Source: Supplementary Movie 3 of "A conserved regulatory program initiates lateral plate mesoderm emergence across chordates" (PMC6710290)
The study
The authors ask how the lateral plate mesoderm (LPM), the source of heart, blood, vessel, kidney and other progenitors, first arises in the embryo. They use live light-sheet imaging, lineage tracing and reporters built from regulatory DNA of the zebrafish gene draculin (drl).

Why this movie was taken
To follow drl reporter cells and endoderm together in one living embryo. The embryo carries drl:mCherry (red; 6.35 kb drl regulatory region, used as the LPM reporter) and sox17:EGFP (green; endoderm reporter). No other treatment is stated. It is a single-panel two-colour view from single-plane illumination microscopy (SPIM), with the embryo in low-melting agarose inside a plastic tube. Filming runs from 50% epiboly (early gastrulation) to the 16-somite stage. The methods give 402-plane stacks every 2 min for 14-17 h; whether every time point is shown is not stated. No clock or scale bar is visible in the two frames seen, and the viewing orientation is not stated.

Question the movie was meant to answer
Where are the cells carrying each reporter over this period, and how do the two populations relate to each other in space?

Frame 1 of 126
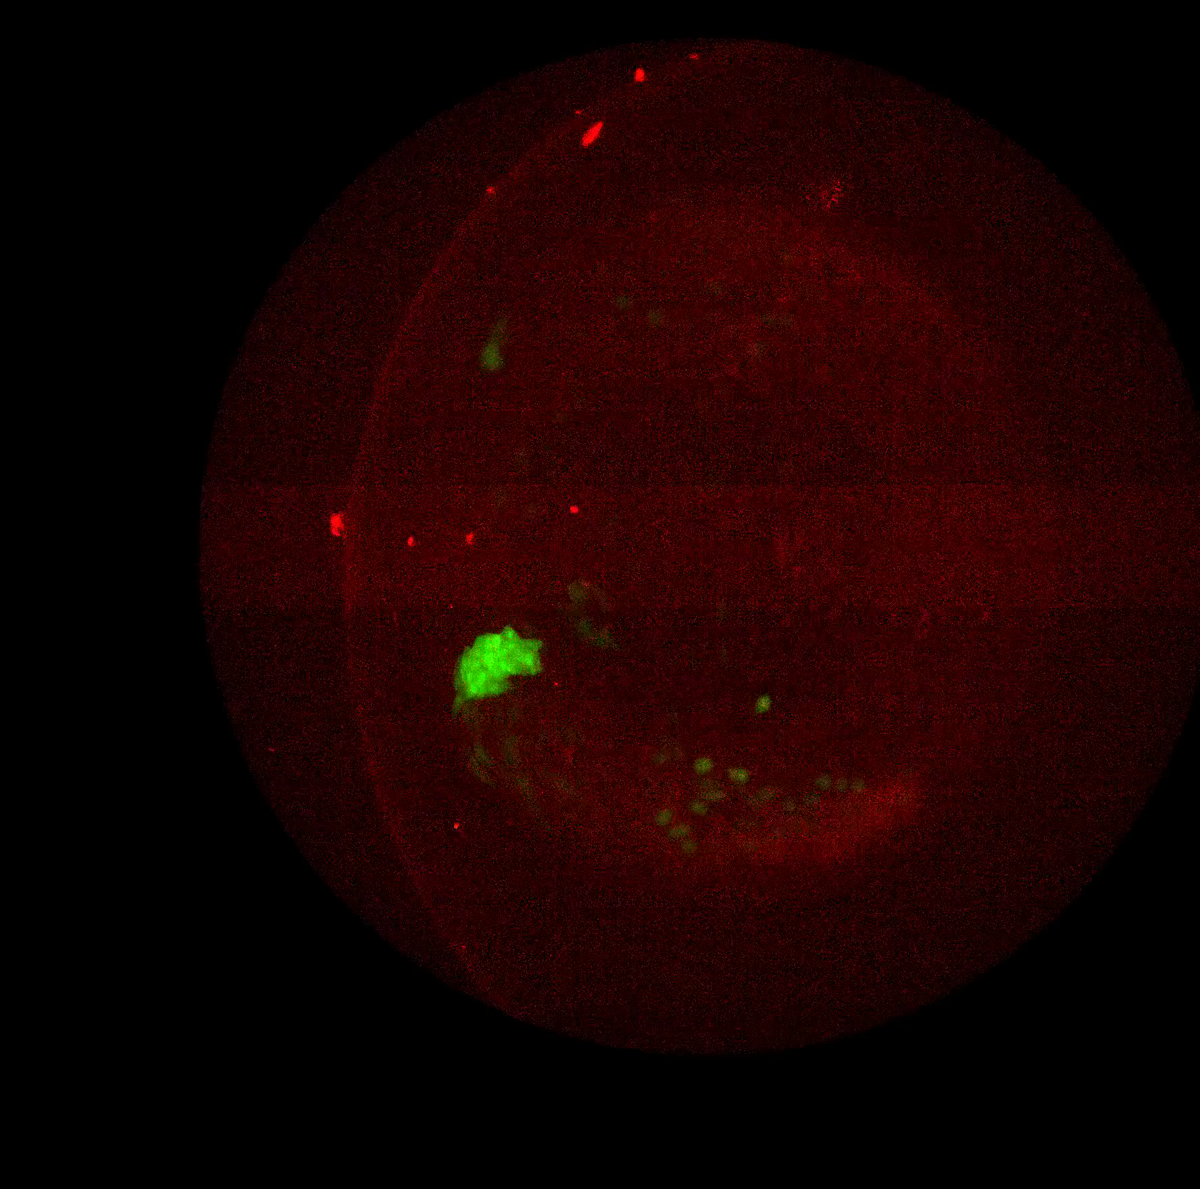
This is a zebrafish embryo in early gastrulation, when the blastoderm spreads over the yolk and cells at its margin turn inward as mesendoderm. Nodal signalling there, in work from other studies, induces endoderm that switches on sox17, while graded Nodal, BMP and FGF signals pattern the neighbouring mesoderm, including future LPM. The two reporters test whether drl-active cells and endoderm start out mixed or adjacent at the margin, and how they separate as the body axis forms.

The sox17 reporter is already on. Its brightest cells form one ragged cluster, most likely the dorsal forerunner cells, which express sox17, travel ahead of the dorsal margin and later build Kupffer's vesicle; if so, they mark the dorsal side. A smaller, dimmer sox17 clump sits apart at the margin. Separate, rounded cells lie along an arc leading away from the cluster, as expected for newly specified endoderm. The drl reporter shows no clearly resolved cells, only a weak diffuse band farther along that arc, roughly 100° around the embryo from the cluster. Because it leads from the presumed dorsal margin toward the animal pole, it is probably anterior axial mesendoderm rather than LPM: drl reporters also mark the hatching gland (PMC4560818), which comes from the prechordal plate. Slow mCherry maturation would make the signal lag behind promoter activation. Some sox17 cells border or overlie the band, but in this projected view that does not establish that any cell carries both reporters. The small intense specks, some outside the embryo, are probably debris.

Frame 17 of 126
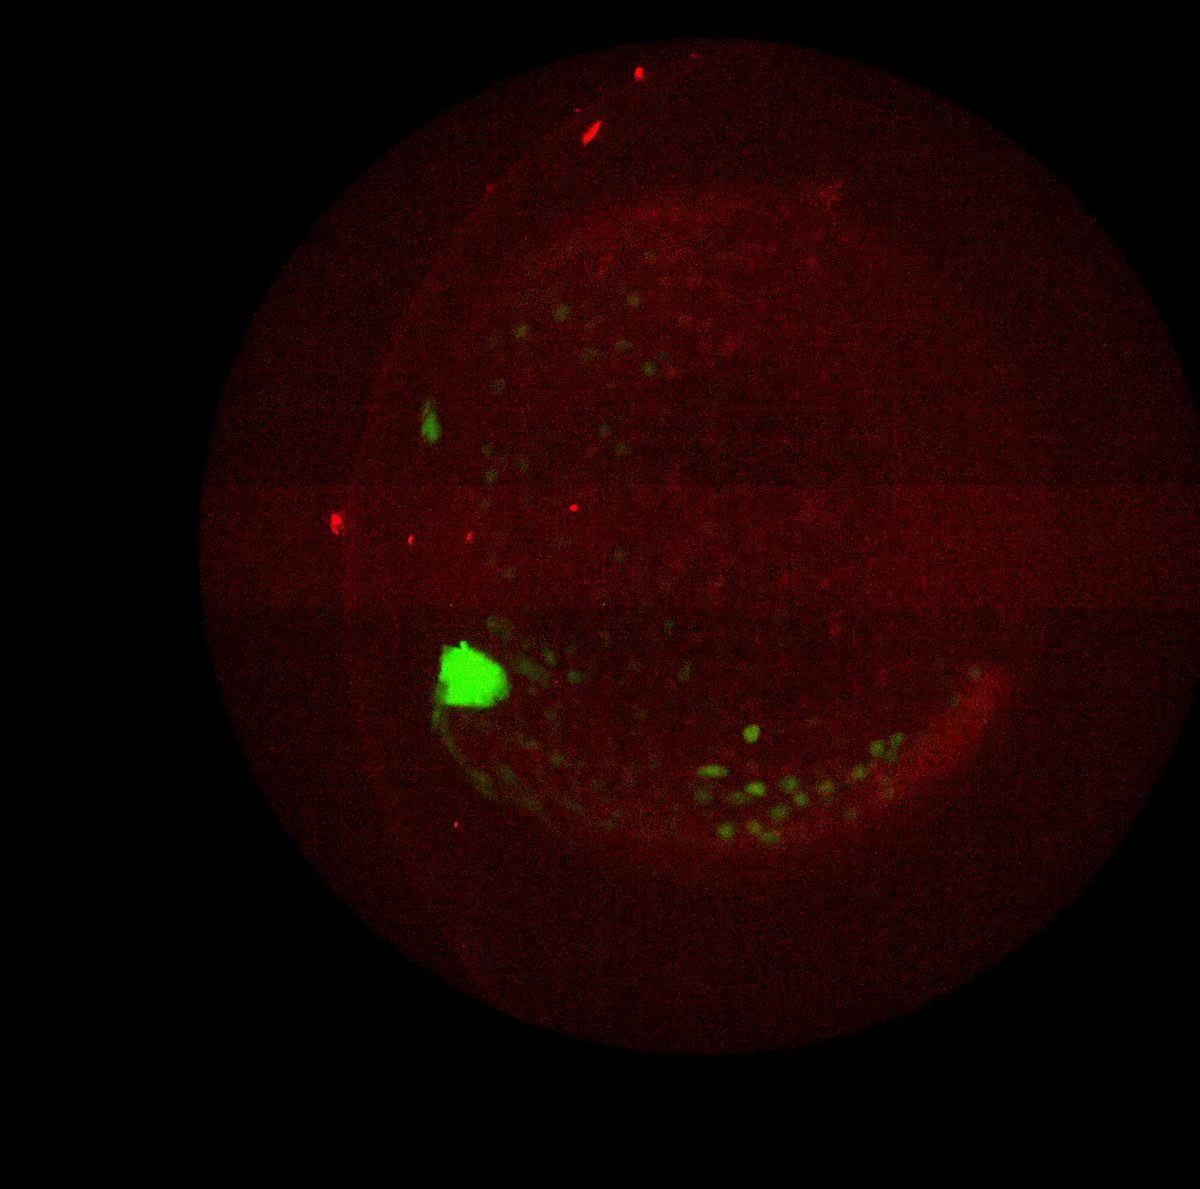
The embryo is moving further through gastrulation: the margin creeps vegetally with the presumed dorsal forerunner cells, while the drl-active front runs the other way, toward the animal pole. The forerunner cells pack from a ragged group into a tighter, brighter mass, supporting that identity; EGFP accumulation and closer packing could both raise the signal. The separate sox17 clump travels along the margin toward them.

More dim, separate sox17 cells appear between the cluster and the opposite side of the embryo. They probably combine newly detectable endoderm with dispersing cells. In other zebrafish work, early endoderm spreads over the yolk by random walk (PMC5450312).

The drl band is now clearer, and its tip lies about 25° farther around the embryo from the almost stationary forerunner mass. Neither whole-embryo turning nor epiboly would separate them this way, so the band is probably migrating prechordal mesendoderm, with mCherry accumulation making it brighter. Brighter sox17 cells shift in the same direction and line the band's inner edge as discrete cells, as expected for endoderm advancing beneath the dorsal axis. The populations are adjacent with some overlap in view, without proof of shared cells.

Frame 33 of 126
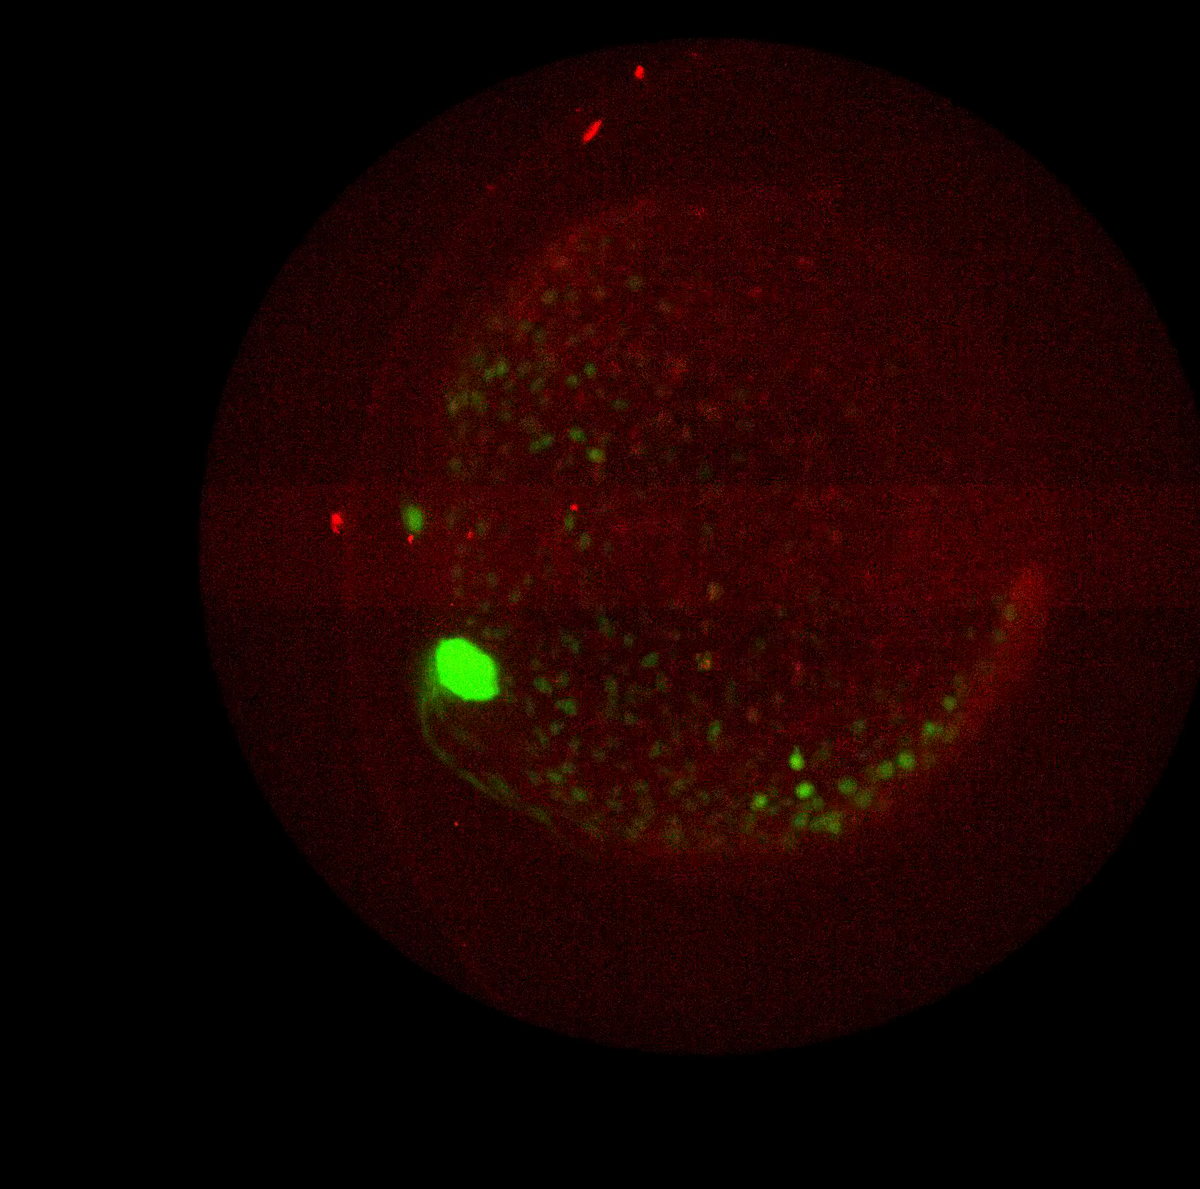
The endoderm is now a sparse sheet of separate cells across much of the embryo's visible face, including a second group far from the presumed forerunner cells. New EGFP accumulation and migration probably both contribute. The forerunner mass smooths into a compact oval, and the isolated sox17 clump closes much of the gap to it while rounding up, probably stray forerunner cells rejoining, though no contact is seen.

The drl-rich tip advances further along the presumed dorsal axis, with brighter sox17 cells travelling beside it as a row along its inner edge. The distant sox17 group moves the opposite way, along the margin toward the forerunner side, as expected for early dorsal convergence. The nearly stationary forerunner mass argues against simple rotation.

Drl activity is no longer confined to the band. Dim drl cells are now scattered around the margin opposite the dorsal side, among the distant sox17 group; these are better LPM candidates than the axial band. About a fifth of sox17 cells show drl signal, well above neighbouring spots, and a few strong ones are traceable over time. They may be double-positive mesendoderm or endoderm retaining early drl activity, although overlap in depth remains possible.

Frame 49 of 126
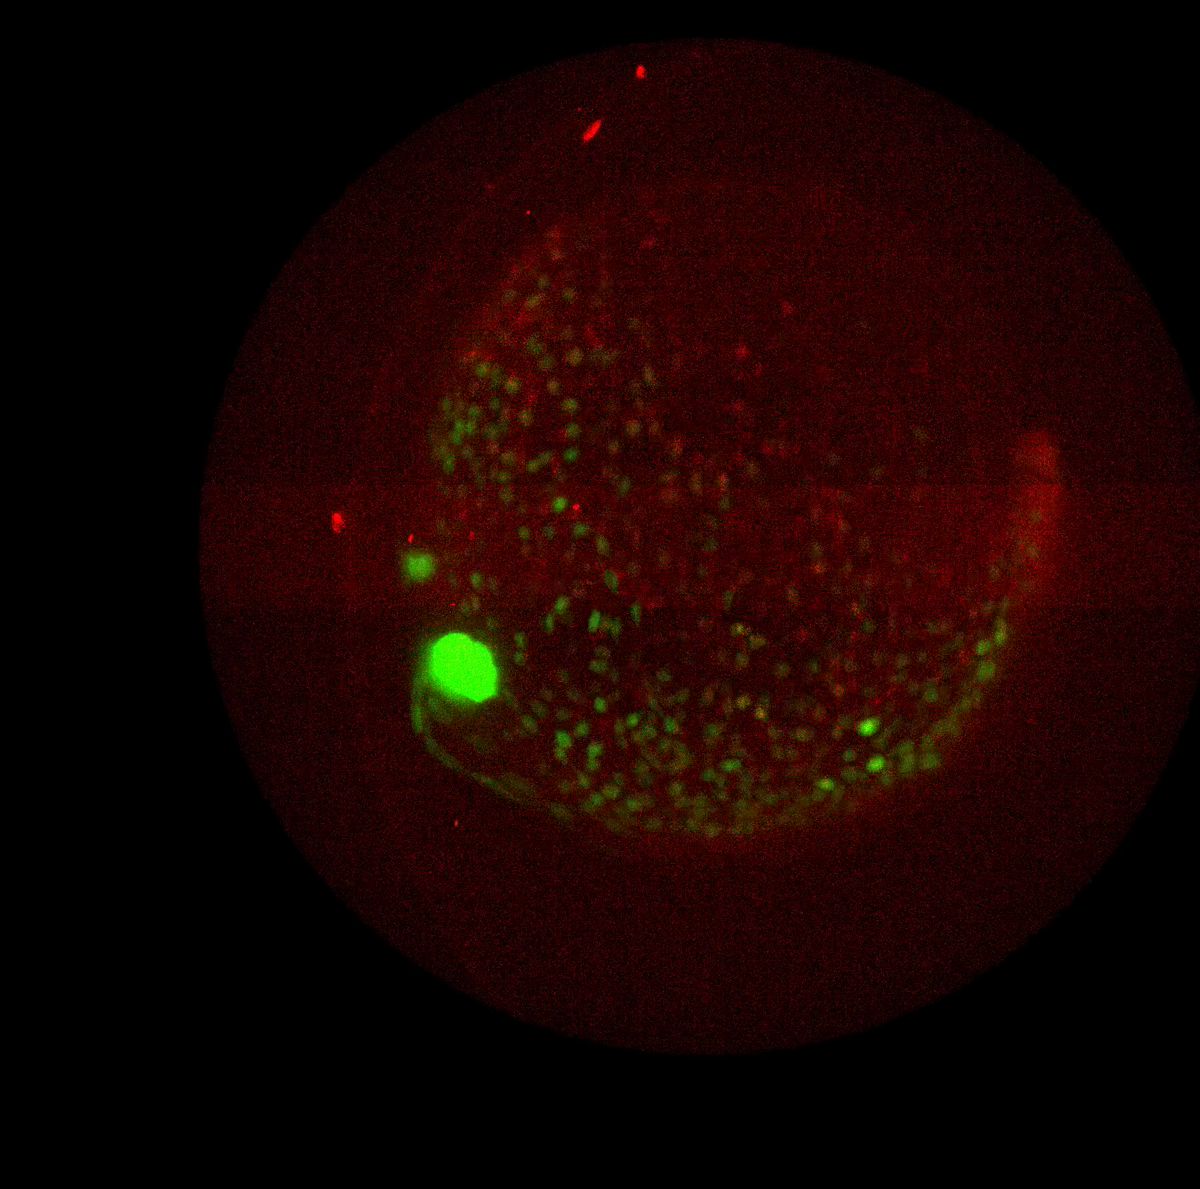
Mesendoderm cells are dividing as endoderm spreads. The two most traceable double-signal cells each give rise to a neighbouring pair, and both members of each pair keep the sox17 and drl signals. Two pairs moving with matching signals make chance overlap in depth unlikely. They show that some cells carry both reporters, though inherited mCherry could outlast drl promoter activity, so their fate remains open.

More mixed-signal and sox17 cells now fill the space between the once-separate endoderm groups, probably through division, dispersal and continuing reporter accumulation. About two in five sox17 cells now carry drl signal above their surroundings, against fewer than one in ten spots beside them. Bleed-through cannot explain this, because the far brighter forerunner mass gives little drl signal.

The embryo is converging and extending rather than turning. The drl-rich tip advances more than 20° farther toward and past the animal pole while the forerunner mass stays in place, so the distance between them along the axis grows. Between them, cells on the visible flank stream toward the dorsal border, and cells already at that border move anteriorly. Many drl cells stream with the endoderm, strengthening the case that they are LPM converging alongside it. The stray clump draws closer to the forerunner mass but remains separate.

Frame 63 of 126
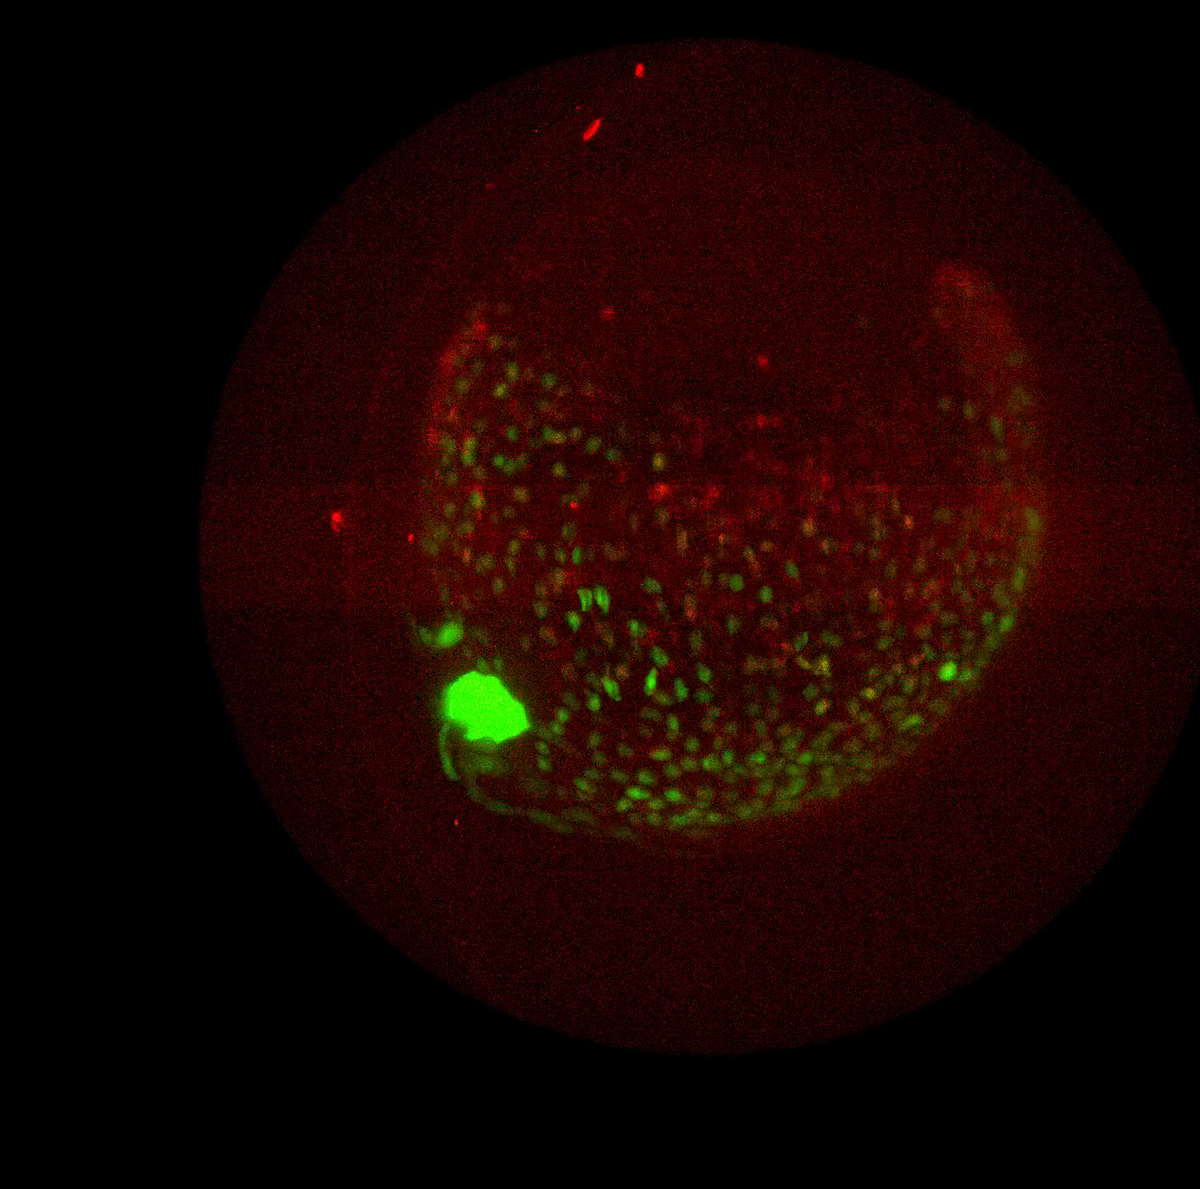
The embryo is lengthening its axis while endoderm converges. Cells along the sox17 border move farther the farther they lie from the forerunner mass: the mass shifts by roughly 10°, a bright border cell about twice as far, and the drl-rich tip more than 30°. The shared direction allows some turning, mostly late in the interval, but the graded movement requires stretching or active migration.

Across the visible face, sox17 cells move toward this border, which becomes more crowded. That fits dorsal convergence, and some cells brighten and elongate as if migrating. The stray clump gains on the forerunner mass but remains separate, while the opposite group closes in, as expected if the margin is closing toward the vegetal pole.

The drl-rich tip leads the axis away from the presumed forerunners, as expected for prechordal mesendoderm. The LPM candidates are the drl-rich cells now strengthening between the endoderm groups and along the opposite edge. They intermingle with dimmer sox17 cells and travel dorsally with them, and about two in five sox17 cells carry some drl signal.

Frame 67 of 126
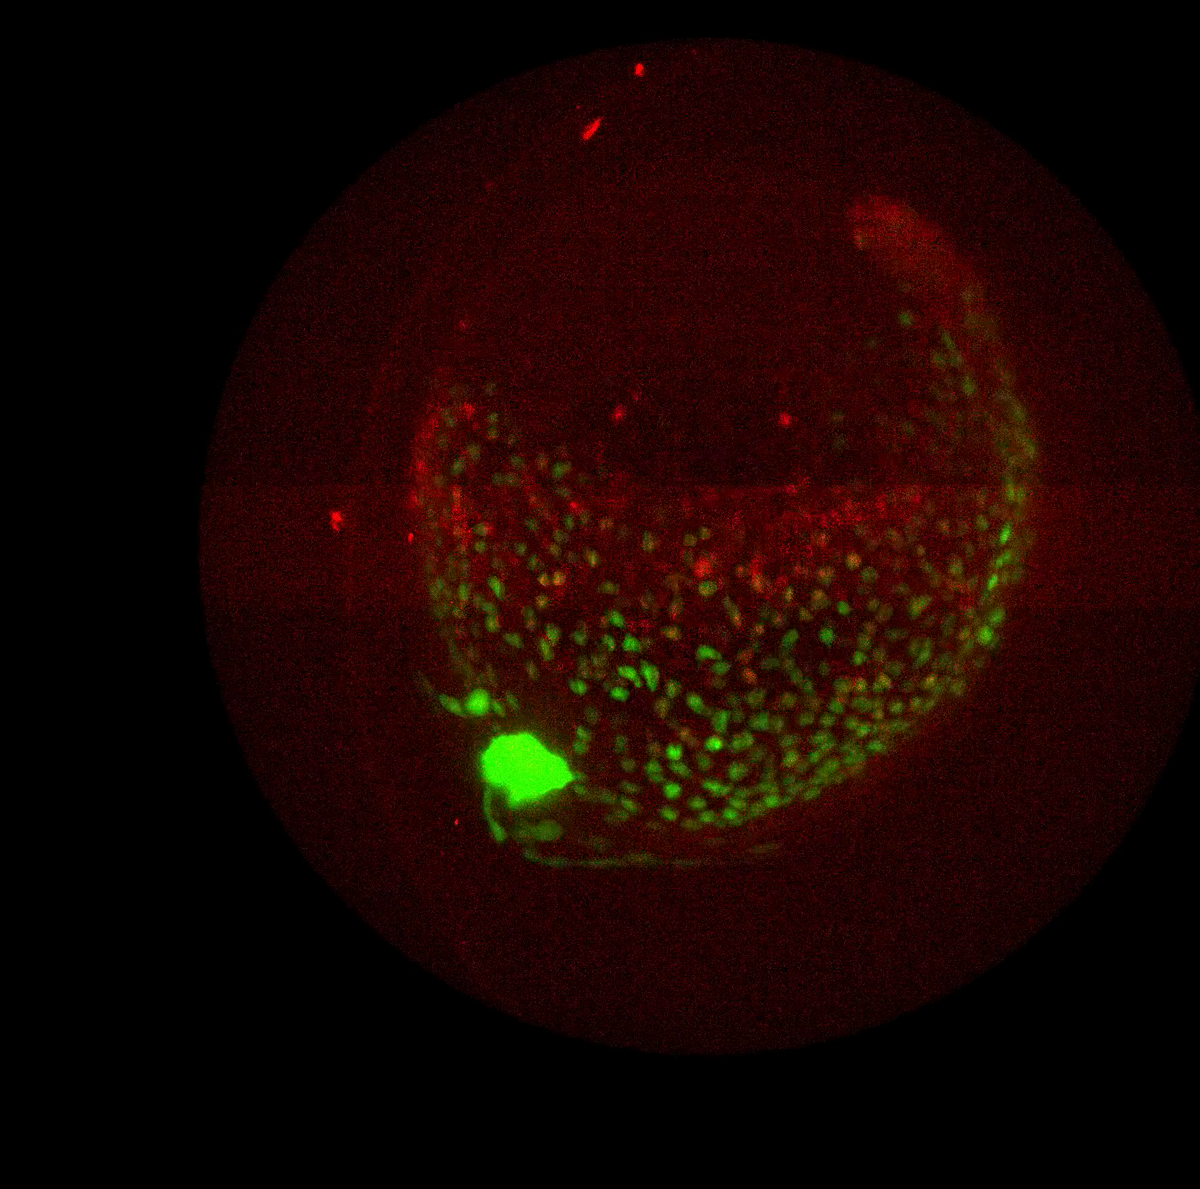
Dorsal convergence appears to be gathering both populations, while the whole embryo now also turns. The forerunner mass, almost fixed until recently, swings by roughly 13°, and the drl-rich tip by roughly 19°. Turning therefore explains most of their motion in this interval, but the tip still gains a little, so axis lengthening continues more slowly.

Turning within the plane cannot explain the central cells: drl and sox17 cells alike move toward the crowded sox17 border, although a roll of the embryo could contribute. The more lateral drl cells, scattered at first, leave cleared yolk behind and gather into a more continuous band along the endoderm's outer edge, as expected if LPM is consolidating. An illumination boundary crosses here and exaggerates the band's brightness, but not its cells' displacement. Sox17 cells mostly occupy the dorsal side of this band, with mixed-signal cells between them.

The stray clump moves with the forerunner mass without closing the gap, so rejoining has stalled.

